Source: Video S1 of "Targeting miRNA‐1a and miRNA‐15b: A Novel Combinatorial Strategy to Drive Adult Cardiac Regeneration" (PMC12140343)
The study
The authors use antisense inhibitors (LNA anti-miRs) against microRNAs, singly and in combination, and test what they do to heart muscle cell proliferation and heart function in rat cells, in mice after myocardial infarction, and in human cardiac organoids kept in normal or low oxygen.

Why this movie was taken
It is part of the basic description of the organoid model. The organoids (also called cardiac mimetics) are 3D aggregates of cardiomyocytes derived from human induced pluripotent stem cells, formed in microwell plates for 2 days and then kept in maintenance medium for long-term culture. The movie shows a single view of one organoid, apparently by transmitted light; no fluorescent marker is mentioned, so the blue-violet tint is not a label. No inhibitor, low oxygen or external stimulation is mentioned for this movie, but this is not stated outright. The organoid's age, frame interval, duration and scale are not given, and no clock or scale bar is visible. Many frames in the file are repeats.

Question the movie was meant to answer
Does the organoid change in shape or position over time, and if so, in what pattern and over what part of it?

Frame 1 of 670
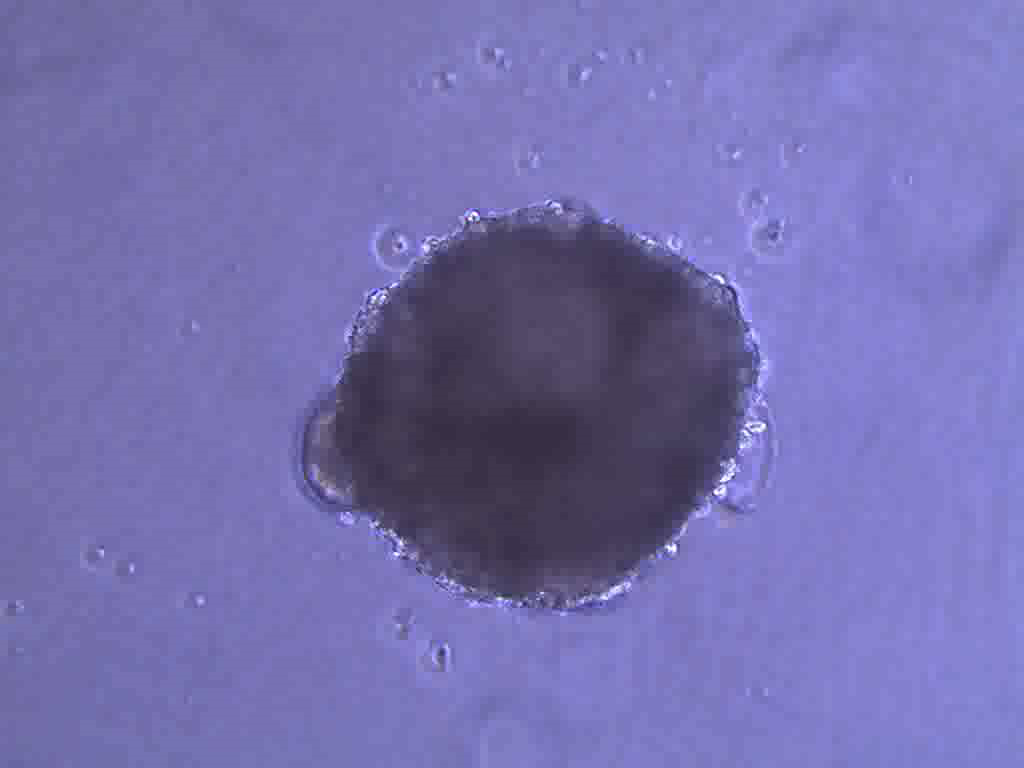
The organoid is a ball of human iPSC-derived cardiomyocytes that have packed together into one tissue. In other work, such cells are immature and often spontaneously active, largely for lack of the inward-rectifier potassium current that holds adult ventricular cells at rest [PMC10751953], although some lines grown as engineered tissue carry a robust one [PMC5918194]. Pacemaker currents and calcium cycling can then bring them to threshold without a nerve or electrode. The action potential opens L-type calcium channels, the sarcoplasmic reticulum releases more calcium [PMC3069979], and the sarcomeres shorten. Gap junctions pass excitation between neighbours, while cadherin-based junctions transmit the pull, so a well-coupled aggregate should shorten as one unit and a poorly coupled one in patches. The movie tests whether this tissue moves, in what rhythm, and over how much of its body.

Here the cells form a single compact, roughly rounded mass, too thick for much light to pass, so its interior hides individual cells and any cavity or dying core. Small, rounded, refractile cells or cell fragments stud the margin, probably loosely attached or shed, and a few lie free nearby. Smooth translucent domes bulge from two opposite flanks; they could be fluid-filled blisters or large blebs. One still cannot tell whether the muscle is contracted or relaxed, so this outline serves as the reference.

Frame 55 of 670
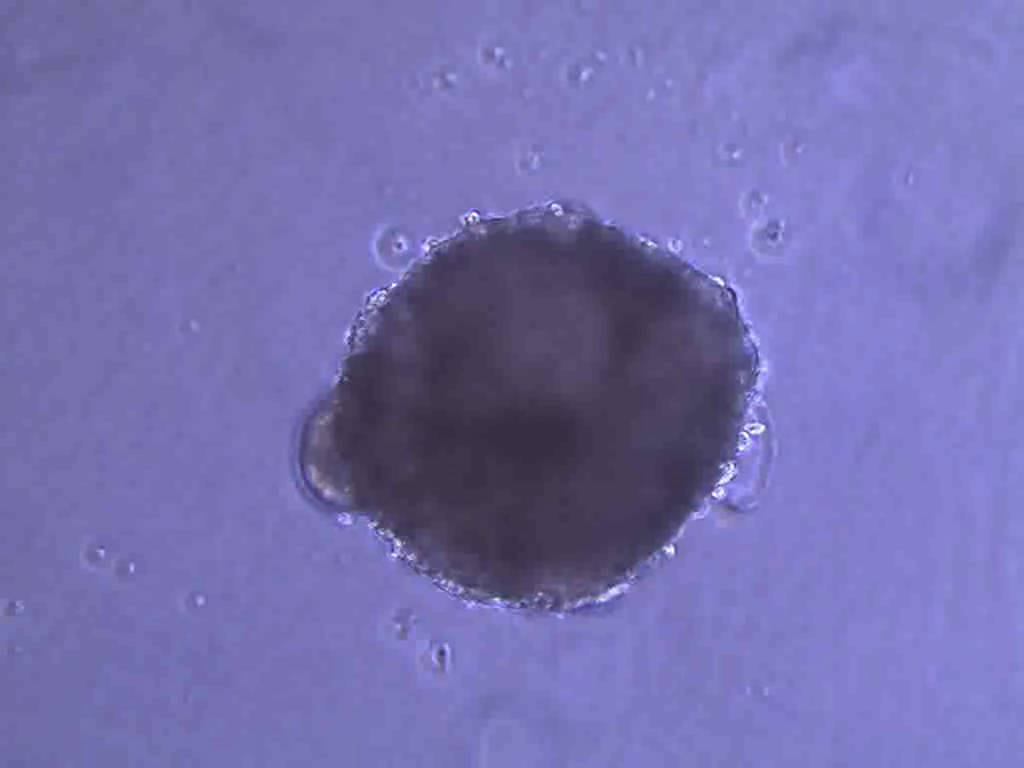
The organoid gives no beat in this stretch, but it is not quite still. Its lower border, the flank beside the thinner dome and the opposite dome creep by less than 1% of the ball's width, away from the side of the thinner dome, while the free cells nearby hold their places. The creep slows with time, and by the last frames the tissue has stopped.

A slow, fading movement shared by much of the margin is what the end of an elastic recoil would look like, so the muscle may be finishing relaxation from a contraction before the movie began. That is a guess: gentle settling on the dish could do the same. In a relaxed muscle, calcium has been pumped back into the sarcoplasmic reticulum and the sarcomeres are long, perhaps while pacemaker current drifts the cells toward threshold, but a quiescent organoid would look much the same. If this is rest, the outline at the end of this stretch, rather than the very first one, is the relaxed shape against which to measure any shortening.

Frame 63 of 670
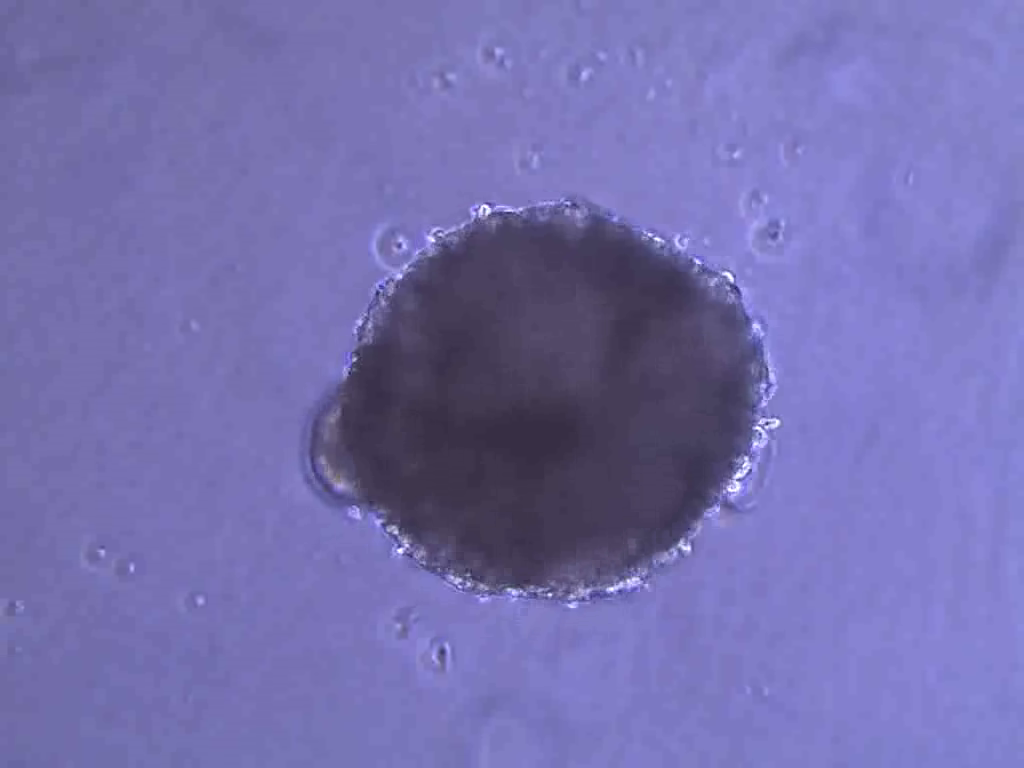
The organoid now moves actively, in what is probably a beat of its coupled cardiomyocytes. Its whole margin shifts progressively toward the flank with the thinner, clearer dome, carrying the opposite dome along, while the free cells nearby stay still, so the tissue moves rather than the dish. The displacement is not purely rigid: the lower border draws inward more than the upper border moves, the flank facing the thinner dome rounds out over much of that dome, and the pale central patch loses contrast, as if thickness were being redistributed.

All sides join in, which suggests excitation spreading through gap junctions and force passing through cell junctions, although a strong contracting region could also drag passive tissue. With little change in overall area, shortening probably reshapes and rocks a nearly incompressible ball. A single excursion cannot separate contraction from relaxation, or show rhythm; a return to the earlier outline would support a beat over drift.

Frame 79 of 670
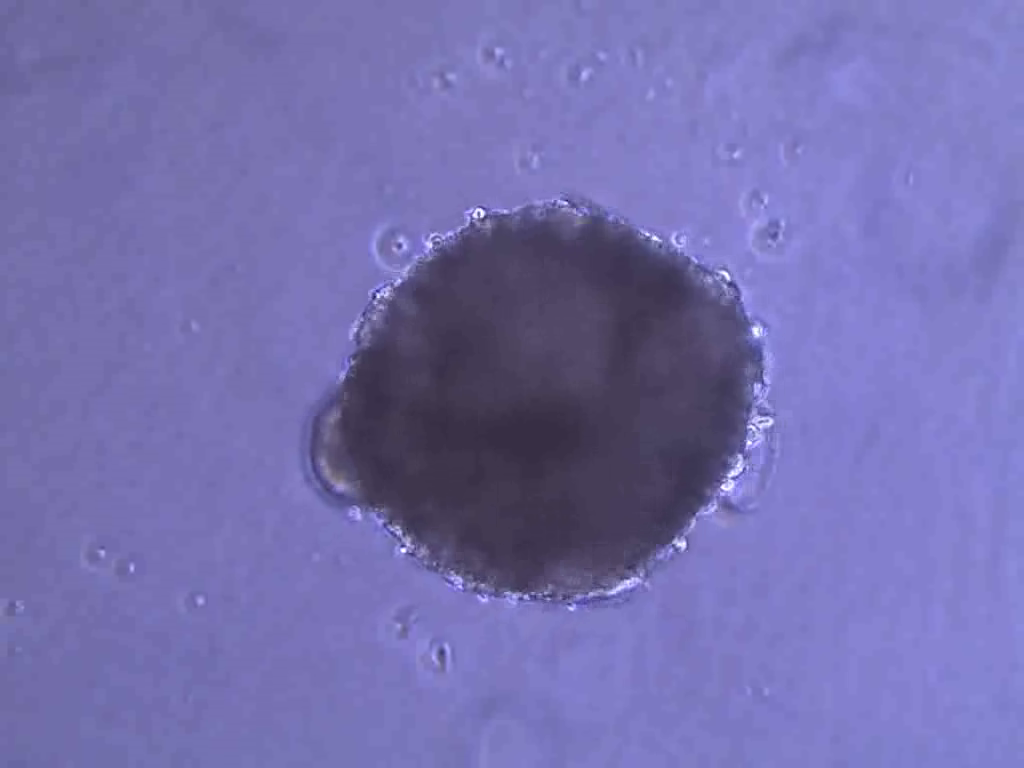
The organoid is now probably relaxing: the movement reverses, which favours a beat over the drift I left open earlier. The tissue first completes its contraction, with the lower flank and the opposite dome still advancing while the upper margin and the cells beside the thinner dome have nearly stopped. The margin then moves back from the thinner dome, uncovering it again. Refractile cells on the upper margin return with the tissue while the free cells outside stay put. The opposite dome ends close to where it began, because it peaks later and has only just turned back, so the two sides of the ball are out of step by a small part of the beat. Later activation there, or the time needed to drag or roll that side along, could each cause this.

In cardiomyocytes, SERCA pumps calcium back into the sarcoplasmic reticulum and the sodium-calcium exchanger expels some, so cross-bridges detach; stretched titin, matrix and neighbouring cells then restore shape. The short hold followed by a return fits calcium clearance, but repeated frames and the missing time scale prevent a true rate. One excursion and return still does not establish a rhythm.

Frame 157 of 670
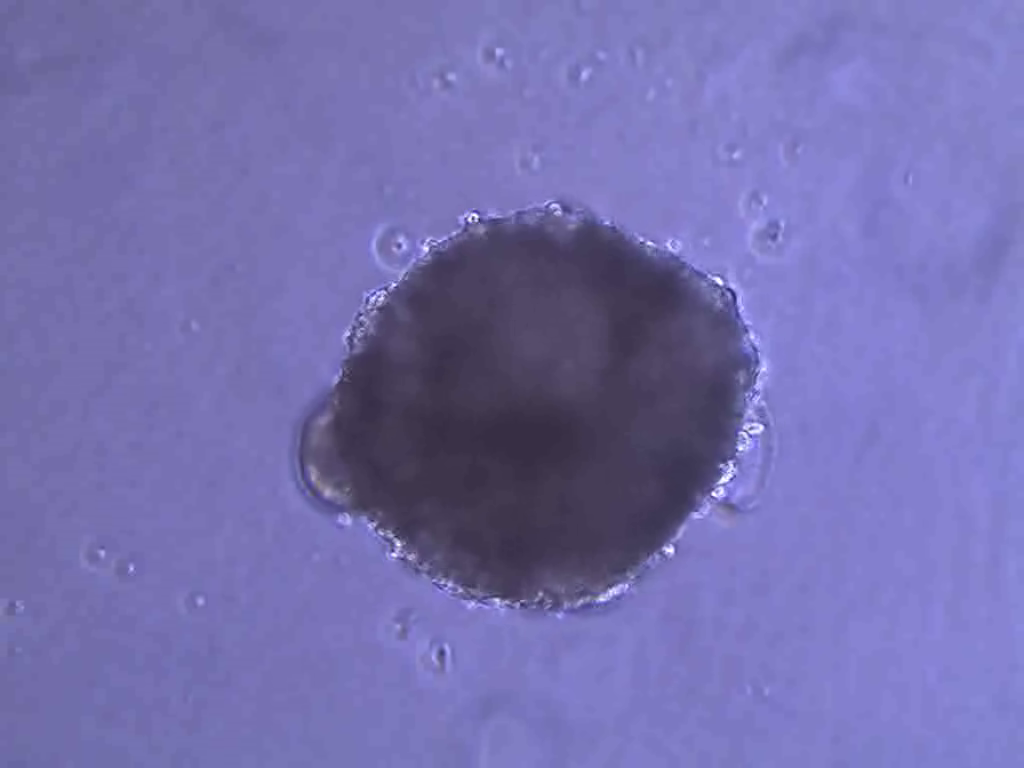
The organoid finishes relaxing and then rests, probably in its diastole. Most of the remaining recoil comes early: the margin facing the thinner dome draws back, the lower border settles outward and the pale central patch regains contrast. The opposite dome and the lower border cover the most ground, as expected of the side that had only just begun to recoil. The tissue then creeps only slightly farther before it is effectively still, with no second beat in the frames compared.

A return that slows as it nears completion fits falling calcium and detaching cross-bridges, with stored elastic strain driving less recoil as it is spent. Passive viscoelastic tissue would slow the final creep too, so the tail need not report calcium clearance alone. The final creep resembles the one in the opening frames, which supports reading those as the tail of an earlier, unseen beat. During the stillness, pacemaker currents may be bringing cells back toward threshold, but that is inferred. Only another excursion of similar direction and extent would show repeated beating.

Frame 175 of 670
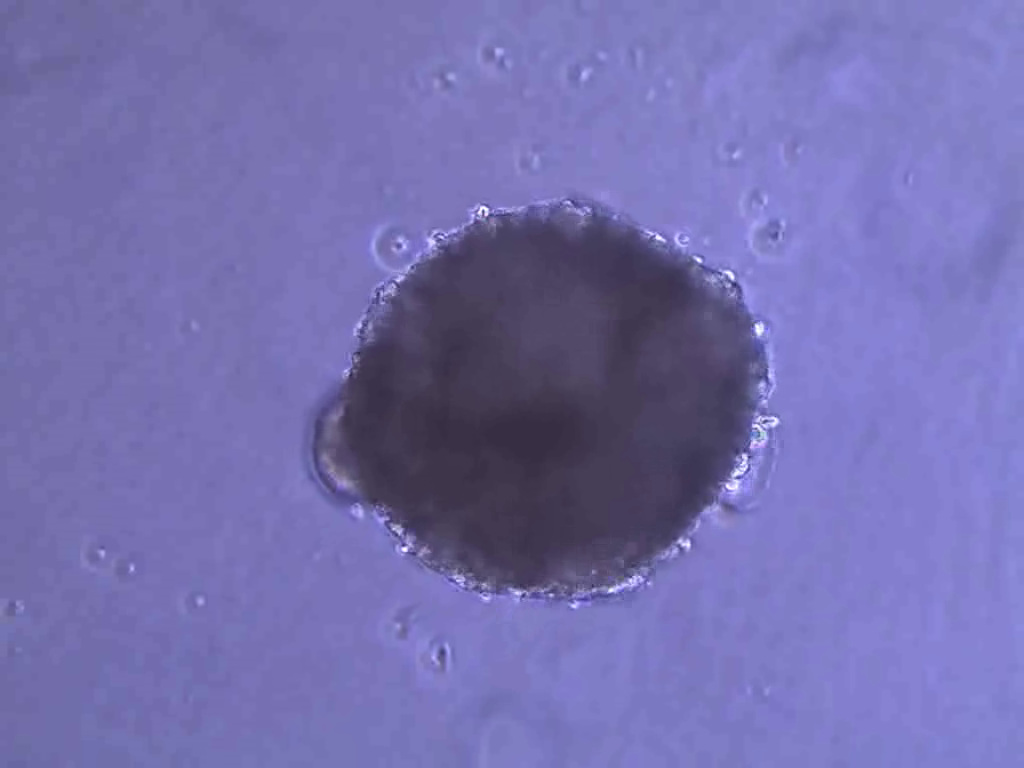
The organoid contracts again, most likely because a second action potential has swept through its coupled cardiomyocytes. The tissue repeats the first excursion: its whole margin moves toward the thinner dome and slightly upward, the opposite dome follows, the lower border lifts, and the pale central patch fades while the free cells stay put. This return to the same path makes drift or a single disturbance unlikely and supports repeated beating, though two beats give only one interval and cannot show regularity.

Most of the movement comes early and the tissue then nearly holds. That fits calcium-triggered calcium release turning on cross-bridges quickly, with force then sustained until calcium clears; the earlier return was more gradual. All sides take part but not quite together: the upper margin and the cells beside the thinner dome lead, the lower flank near the opposite dome reaches its peak a few frames later, and the leading side has begun to recoil by the last frame. Excitation spreading from one side would do this, but so would a strong region dragging or rocking the rest, since much of the motion is a shared shift. The pacemaker site stays hidden.

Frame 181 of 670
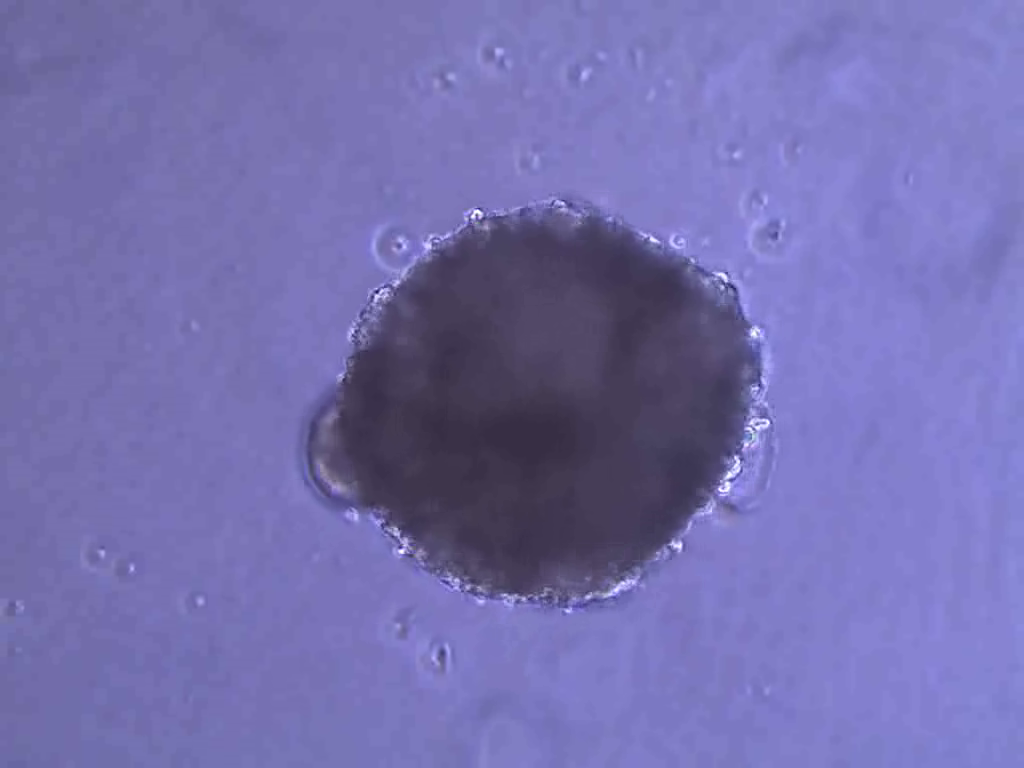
The organoid is relaxing from its second beat, most likely because calcium is leaving the cytosol and cross-bridges are letting go. Its margin draws back from the flank with the thinner dome and the lower border settles outward, while the free cells stay put. This retraces the first recoil, so the tissue now repeats both phases of its cycle along one path, which strengthens the case for rhythmic contraction, though not for its regularity.

The recoil is uneven: refractile cells on the upper margin move farther than those on the lower flank near the opposite dome. That flank also peaked last, as in the first beat, so it is still early in its own recoil while the upper margin is well into it. The same order in both phases and in both beats points to a fixed difference across the ball. Later activation, a longer contraction, or mechanical delay as that side is dragged or rolled could each cause it. The opposite dome, which had only just turned by the start of this stretch, now moves outward with the tissue. The return is still incomplete.

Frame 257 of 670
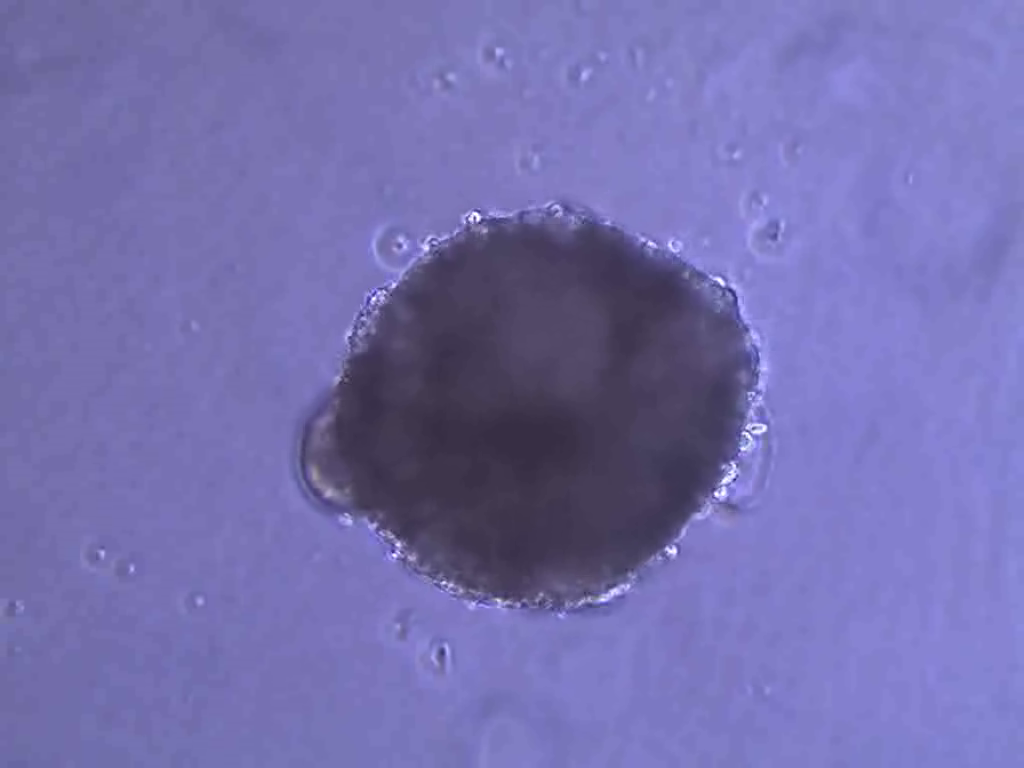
The organoid completes its second relaxation and rests, probably because cytosolic calcium has fallen far enough for most cross-bridges to stay detached, and in the last frames its third beat begins. The margin facing the thinner dome finishes drawing back, the opposite dome and lower flank move outward, and the pale central patch regains contrast. Nearly all of this comes early; the tissue then holds almost still until about frame 253. From 255 the upper margin and the cells beside the thinner dome step toward that dome, a small fraction of a full excursion, while the lower flank near the opposite dome hardly stirs.

During the recoil, refractile cells on that lower flank move at least as far as those on the upper margin, so the unevenness in my last note was largely a difference in timing. Cells beside the thinner dome change in sharpness as they settle, which fits some tilting out of the focal plane.

Both beats end in a similar resting shape, as expected of elastic recoil without residual contracture. Pacemaker drift toward threshold during the pause remains inferred. The new onset comes after a pause like the last one, the first test of regularity.

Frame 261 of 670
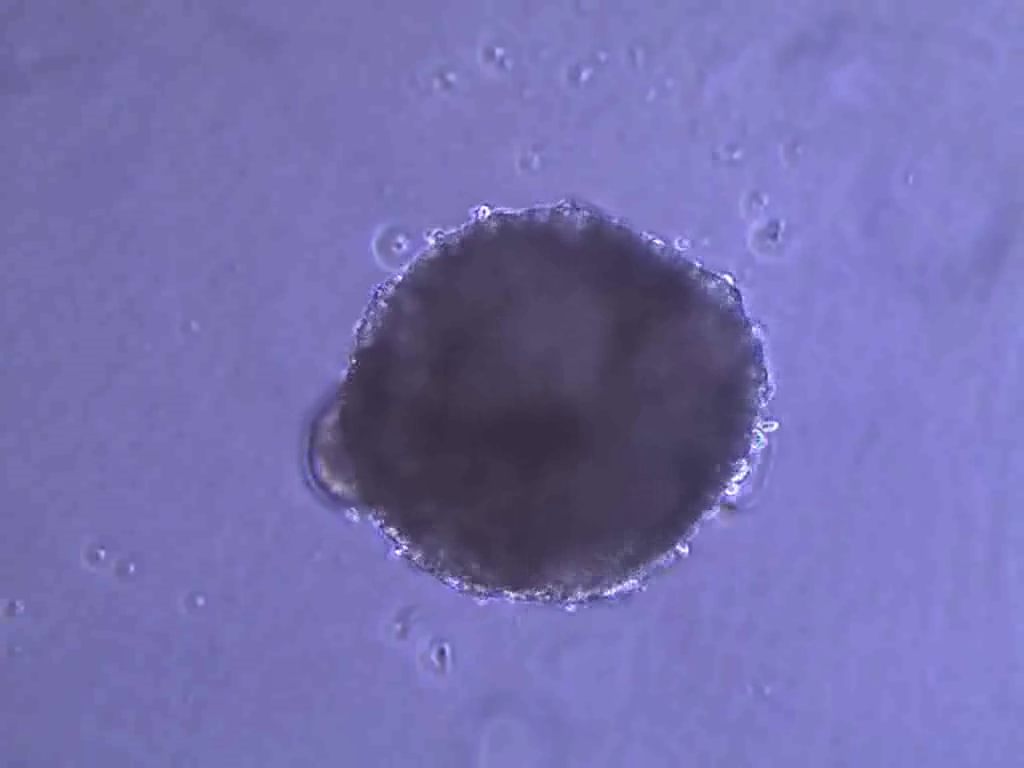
The organoid's third contraction develops, probably because another spontaneous action potential has released calcium throughout its coupled cardiomyocytes. The margin pushes toward the thinner dome and slightly upward, the lower border lifts and the pale central patch begins to fade, while the free cells outside stay put. The tissue covers more than half of a full excursion within these few frames and has not clearly slowed by the last, so the contraction is probably not yet at its peak.

Cells beside the thinner dome travel farthest, while those on the lower flank near the opposite dome move least. Part of that gradient is timing, because this flank has trailed in each beat so far; unequal force, stiffness or tilt could explain the rest. The muscle therefore reshapes the ball as well as shifting it.

The three onsets lie about 100 frames apart, the first good sign of regular beating and consistent with a stable pacemaker inside the tissue. The authors' caption calls the contraction spontaneous, so an electrode is not needed to explain the rhythm, although the movie alone cannot show that.

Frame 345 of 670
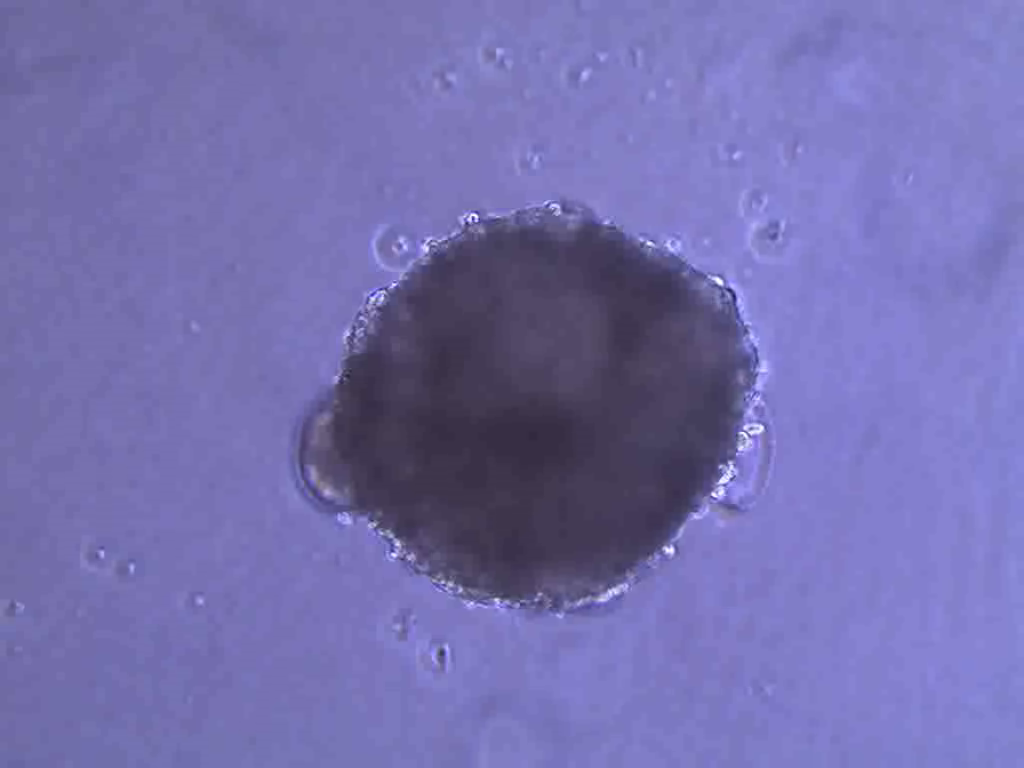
The organoid finishes its third contraction, relaxes and rests, as cytosolic calcium presumably falls and cross-bridges release. The tissue first advances farther toward the thinner dome, most of all on the lower flank near the opposite dome and on that dome itself, which trail the rest. It then recoils, uncovering the thinner dome; the pale central patch regains contrast and the opposite dome moves outward. Most of the return is over about halfway through the interval, and the muscle then stays essentially still, with no fourth beat in the frames compared.

The upper margin recoils first and the flank near the opposite dome last, the third time in this order, so the lag belongs to the tissue or to how it rests on the dish. Measured from its own peak, the opposite dome returns about as far as the cells beside the thinner dome. The sides therefore differ less in how far they move than in when. The margin also becomes more angular at rest, so active tension probably smooths the outline and recoil undoes it.

Three beats now end in a similar relaxed shape. If the rhythm holds, a fourth onset is due soon.

